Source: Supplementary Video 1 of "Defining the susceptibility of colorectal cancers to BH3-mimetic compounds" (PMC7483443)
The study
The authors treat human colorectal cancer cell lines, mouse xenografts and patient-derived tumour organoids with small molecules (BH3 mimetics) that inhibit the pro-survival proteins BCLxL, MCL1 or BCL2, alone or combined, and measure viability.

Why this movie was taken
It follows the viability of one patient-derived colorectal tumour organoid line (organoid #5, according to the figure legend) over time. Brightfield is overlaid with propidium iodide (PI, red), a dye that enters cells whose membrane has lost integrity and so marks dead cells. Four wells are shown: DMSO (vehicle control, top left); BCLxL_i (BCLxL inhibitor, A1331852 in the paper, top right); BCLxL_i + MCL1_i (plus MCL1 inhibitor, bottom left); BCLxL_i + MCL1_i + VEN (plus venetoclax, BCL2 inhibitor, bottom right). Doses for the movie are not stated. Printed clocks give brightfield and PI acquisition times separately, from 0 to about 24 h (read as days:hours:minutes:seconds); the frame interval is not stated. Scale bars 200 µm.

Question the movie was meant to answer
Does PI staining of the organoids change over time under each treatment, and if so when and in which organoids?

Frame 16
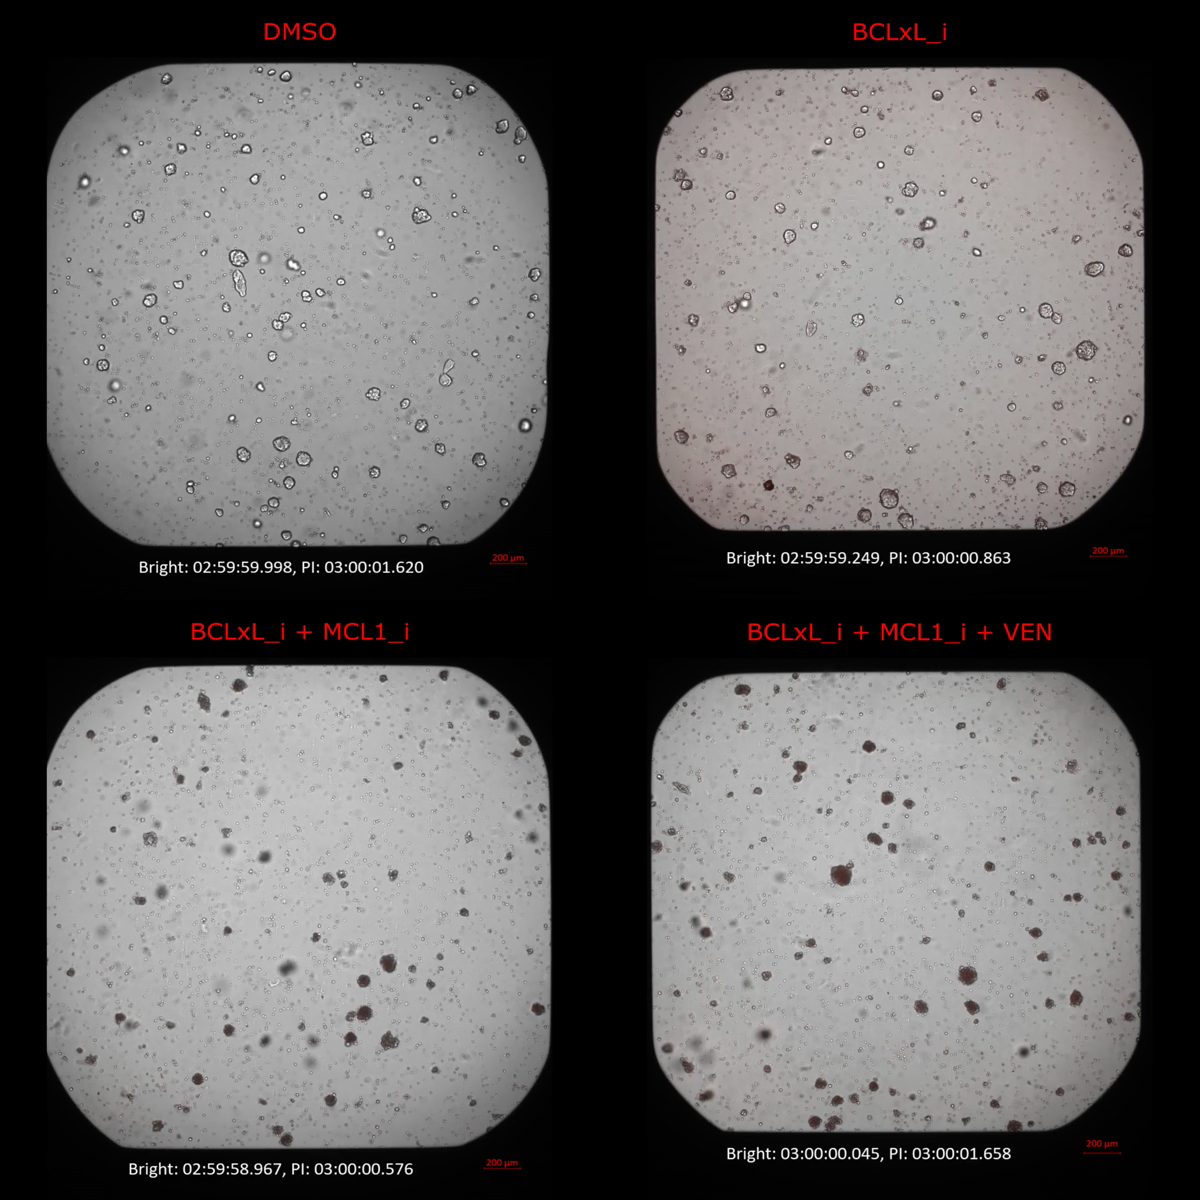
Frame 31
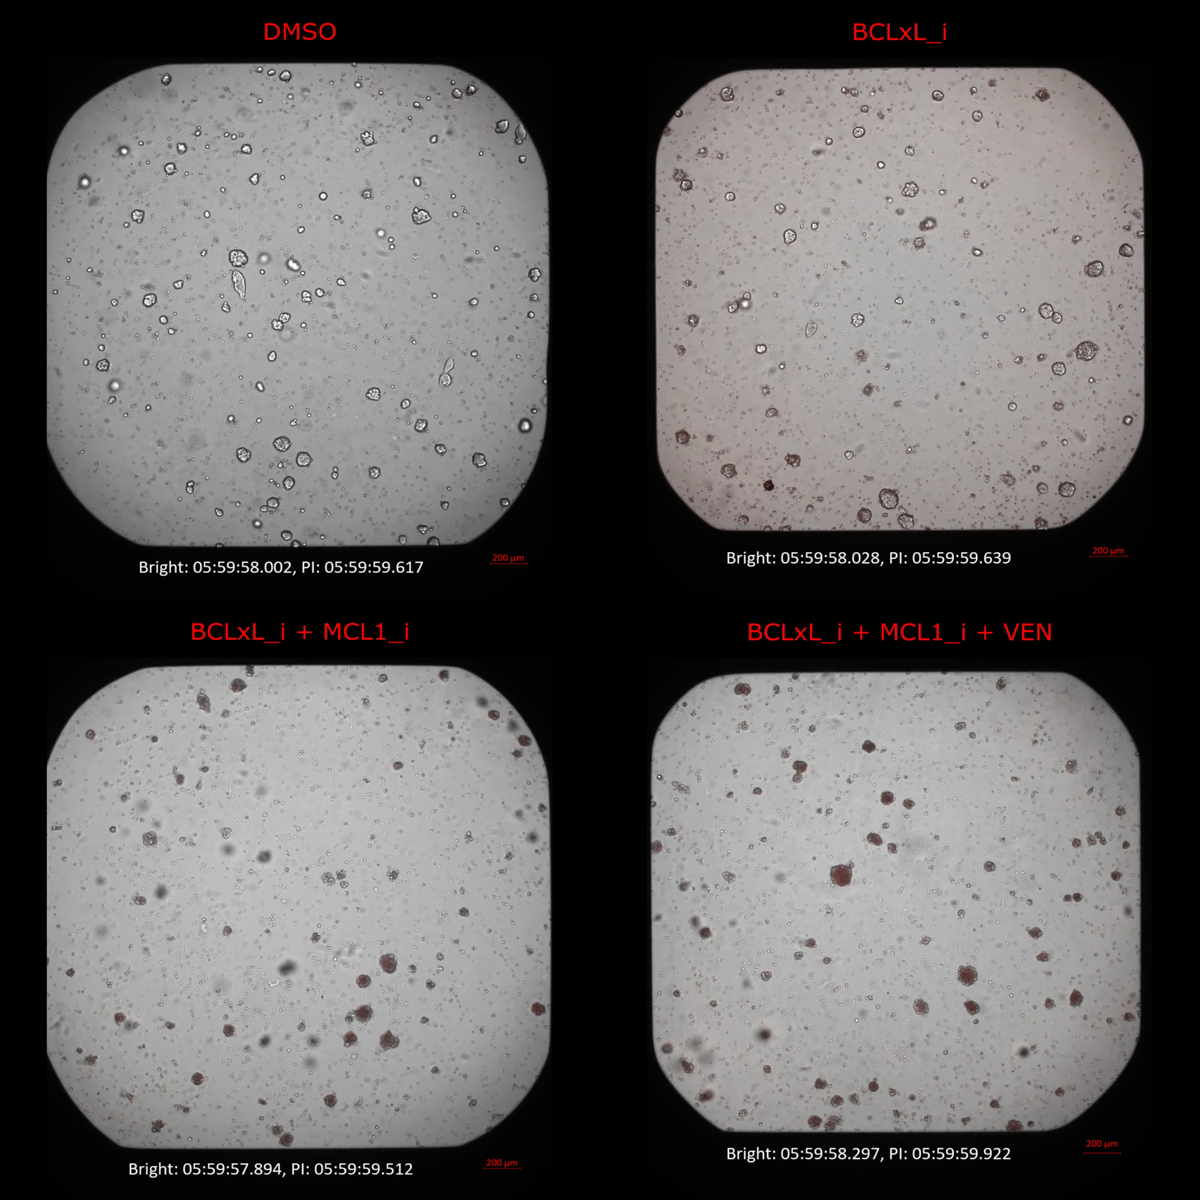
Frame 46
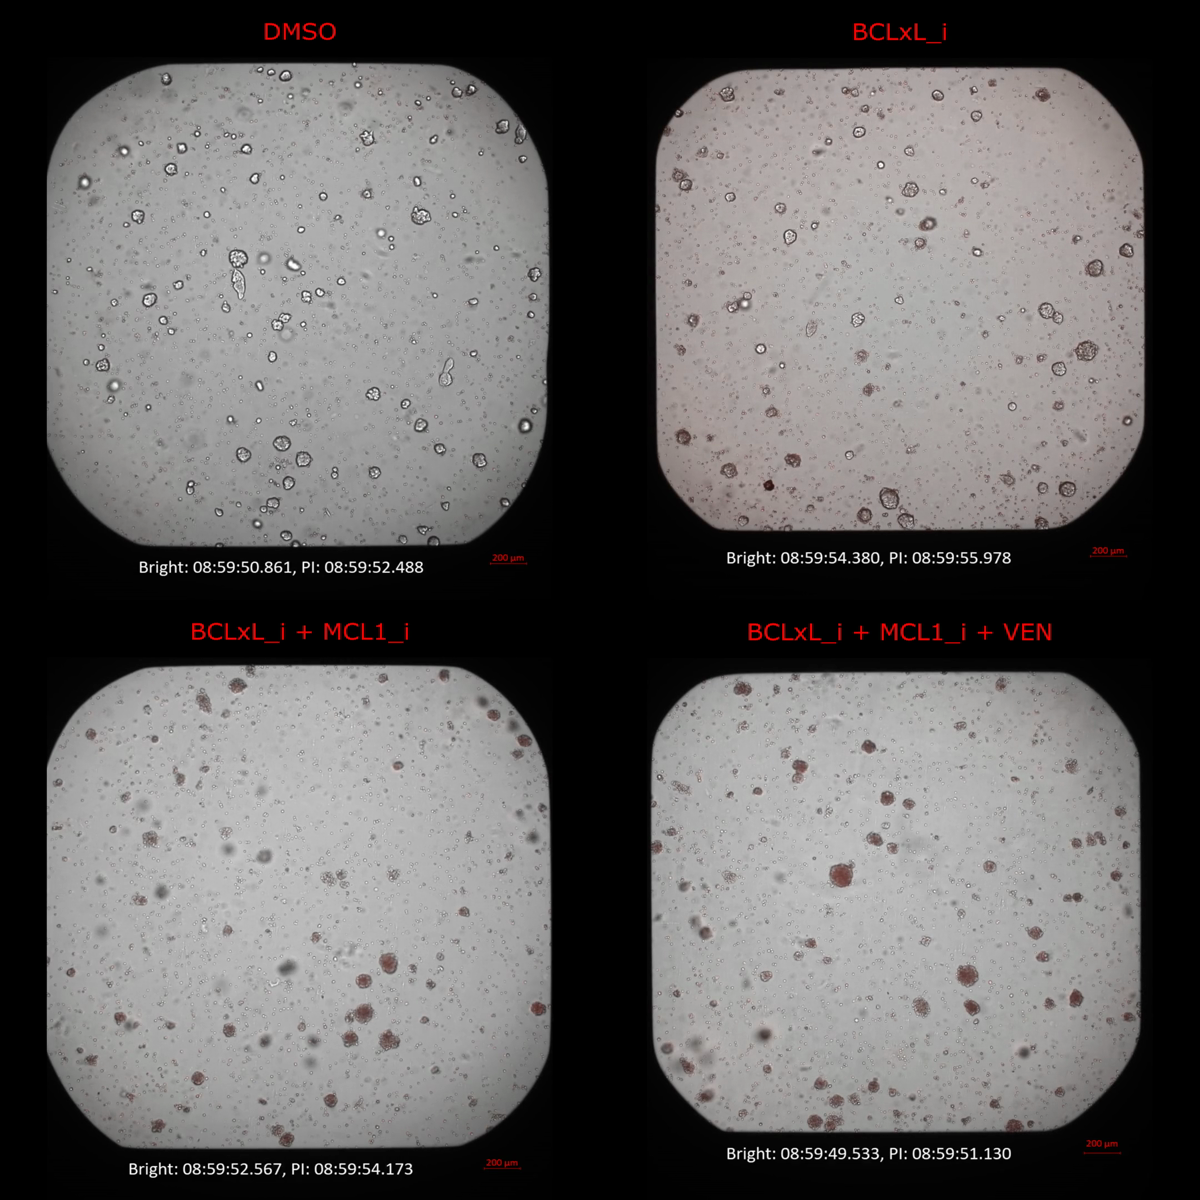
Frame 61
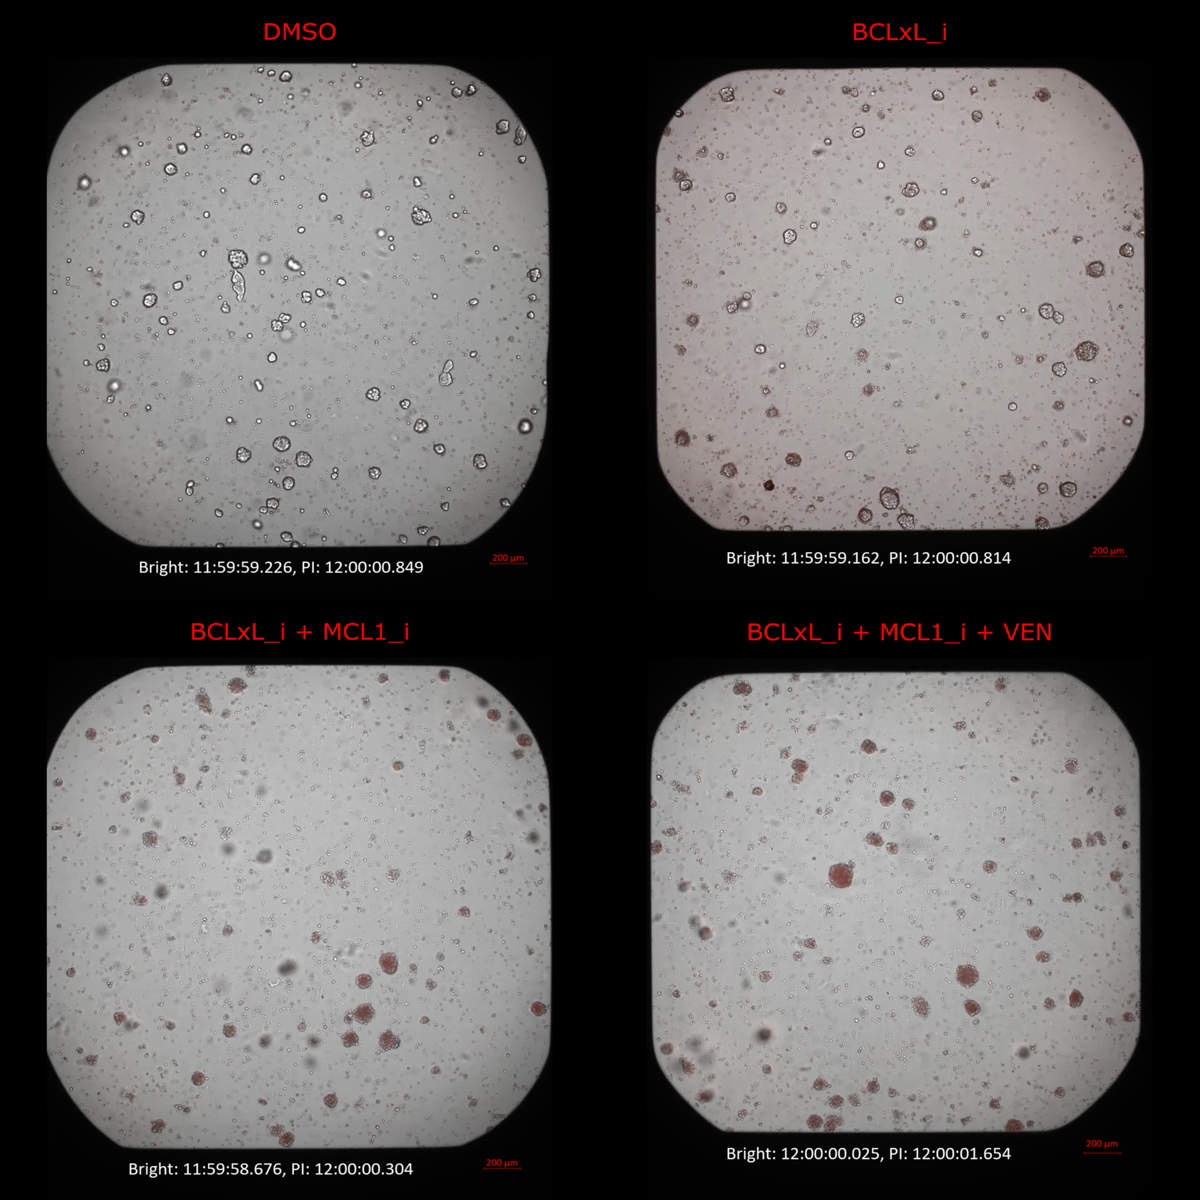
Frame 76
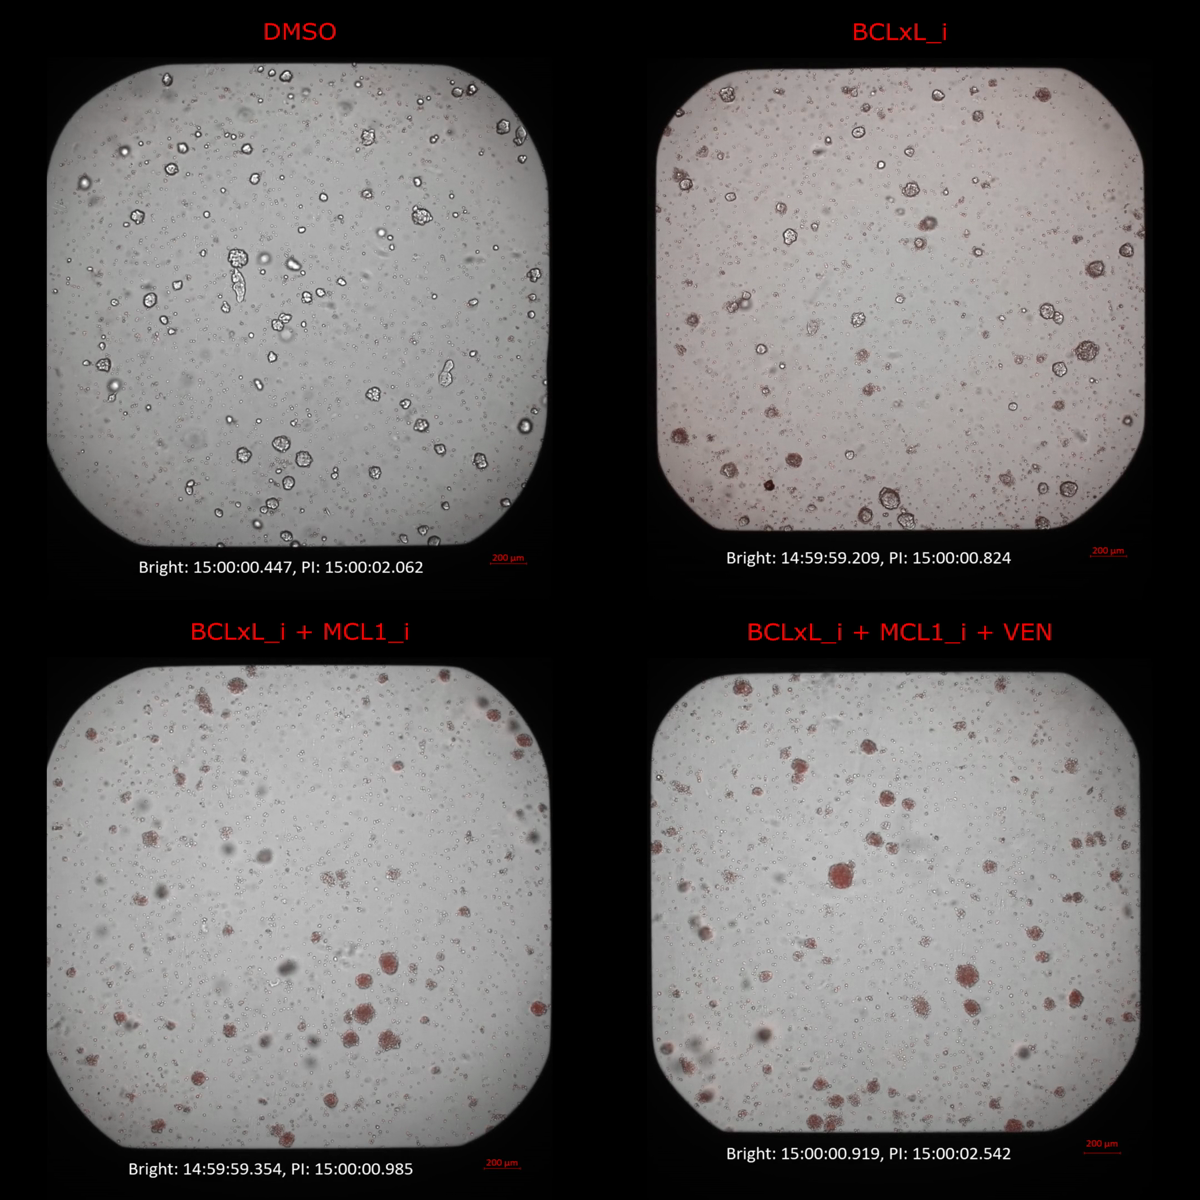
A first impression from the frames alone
Organoids from one tumour fail one by one over 24 h when only BCLxL is blocked. Seen: one or two larger organoids stain above the background tint at 3 h and about 20 to 30 of 50 at 24 h, depending on how weak a signal is counted, while others keep crisp outlines. Recruitment is gradual, not a single wave. Inference: each organoid may cross its death threshold at a different time as MCL1 cover fluctuates or BH3-only proteins accumulate. Alternatives are fixed clonal differences or local differences in drug or health. Survivors could be persistent or simply later.

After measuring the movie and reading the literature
Blocking BCLxL alone kills organoids unevenly and gradually
In one well where only the survival protein BCLxL was blocked, 32 of 47 larger organoids from one bowel tumour took up the death dye within a day, and most darkened gradually and to different degrees with no sudden individual collapse.

What cannot be settled here: cause, replicate wells and fate after 24 h. One test also went against my own earlier reading, given below.

Blocking BCLxL alone leaves one tumour line's organoids in unequal states after a day. The movie holds 25 hourly images. The BCLxL_i well carries a red background that is flat after about 4 h. After removing it, 1 of 47 larger organoids exceeds 5 grey levels at 3 h and 32 of 47 at 24 h; a threshold of 8 leaves 14. No background decoy (0 of 1000) and no DMSO organoid (0 of 57) passes 5, although DMSO red is clipped. Brightfield agrees: 33 of 47 darken more than any DMSO organoid, and 27 of those are PI-positive. The reader's counts stand.

'One by one' does not. PI rises as a ramp in every treated well, even where organoids collapsed at 1-2 h, so PI timing cannot date death. In brightfield, a line is preferred over a step in 32 of 39 darkening organoids. Only 6 have a concentrated drop, all starting at 1 h. With MCL1 also blocked, 35 of 35 have one, at 1-2 h. Loss under BCLxL inhibition alone is thus mostly gradual at organoid scale; it may still be many abrupt single-cell deaths.

Against my earlier claim of a steady, early-set rate: darkening at 1-4 h does not predict darkening afterwards (rho 0.04). Early darkening does mark final PI (11 of the top 15 against 1 of the bottom 15), but similar correlations appear in the combination wells, where nearly all organoids collapsed early. Thickness or dead mass could produce them. Starting health contributes (rho -0.40); position, tint and neighbours show nothing. One Gaussian fits final PI better than two, with little power at n=47.

Seen: unequal, mostly gradual decline in one well. Untested: MCL1 cover, BIM or NOXA, clonal differences. The combination wells fit MCL1 as a buffer but do not say why organoids differ. Bulk viability at this dose is about 70%, overlapping venetoclax alone, so the bulk effect is weak.

The paper pictures a mixed response (Fig. 1f) without counting it; Supp. Figs 1-5 add no per-organoid data. The nearest paper opened, PMC10709344, already shows unequal death among organoids of one patient line under chemotherapy. What is left is a modest new case under BCLxL inhibition. Raw PI, replicate wells and a caspase reporter with single-cell resolution would test it.

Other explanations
A. Independent whole-organoid threshold crossings at random times (reader's idea), about 10%. For: the fastest 2-h window starts at 8 h or later in 12 of 39, and early darkening does not predict late darkening, so timing does vary. Against: the only 6 concentrated drops all start at 1 h; a line is preferred in 32 of 39. 
B. Two fixed populations, about 10%. For: organoids were grown from single cells. Against: PI at 24 h fits one Gaussian better (BIC 112 v 123), though n=47 has little power. 
C. Starting damage as main cause, about 10%. For: darker at the start means more PI (rho -0.40, p=0.005). Against: only partial; the early-darkening link remains after allowing for it. 
D. Optical thickness, focus or PI loading making equal death look unequal, cannot be excluded, about 5% as the whole account but probably a large share of the PI spread. For: the same correlations and PI ramps in the combination wells. Against: unequal brightfield change, with some organoids staying crisp to 24 h. 
E. Position, drug gradient or tint, <5%: x, y, radius, local tint and neighbour distance all p>0.2; neighbour correlation 0.17, p=0.14. 
F. Display scaling alone: excluded for differences within the well (decoys), but absolute PI cannot be compared between wells.

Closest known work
Nearest: PMC10709344 (opened passages): single-organoid live imaging with a death dye shows sensitive and resistant organoids inside one pancreatic patient line under chemotherapy. Same: unequal death among organoids of one line. Different: tumour type, drugs, days-long endpoint. Left as new: the same kind of inequality under BCLxL inhibition in one colorectal line, with its gradual 24-h brightfield course against near-synchronous collapse when MCL1 is also blocked. PMC7483443 (opened; source): pictures it, bulk viability only. PMC13205027 (opened passages): colorectal organoids vary within a culture to FOLFOX, by size and redox. PMC10216787 (opened passages): PI and caspase dye per organoid; states organoids within a well can differ. PMC4461398 (opened passages): fractional killing in single HeLa cells under TRAIL, threshold shifted by BCL-2/BCL-XL. PMC8630104, PMC8067732 (opened passages): BCL-XL dependence in colorectal organoids and lines; no per-organoid timing in the passages read.

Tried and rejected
Steady organoid-specific rate set in the first hours: withdrawn, because early and late brightfield darkening are uncorrelated and the PI correlations also occur in wells of already collapsed organoids. PI crossing time as death time: rejected. PI line-versus-step test as evidence of gradual death: rejected, it gives lines in every treated well. Darkening window counted from 0 h: replaced by 1 h onward, because brightfield display changes between frames 1 and 6; my earlier '7 with concentrated drops' becomes 6 of 39. The 1-h version has its own weakness: in the triple well collapse starts before 1 h, so step and line tie there (10 v 11 of 26). Two-population mixture: not preferred. Size (rho 0.29, p=0.05), position, tint, clustering: not significant. Rim-first death: not supported, PI higher over the centre in 27 of 27, as thickness would give. DMSO as PI zero: weak, clipped; in its least-clipped places (n=6) excess is at most 2.8. Correlation to the 1-h image: unhelpful, live DMSO organoids lose it too.

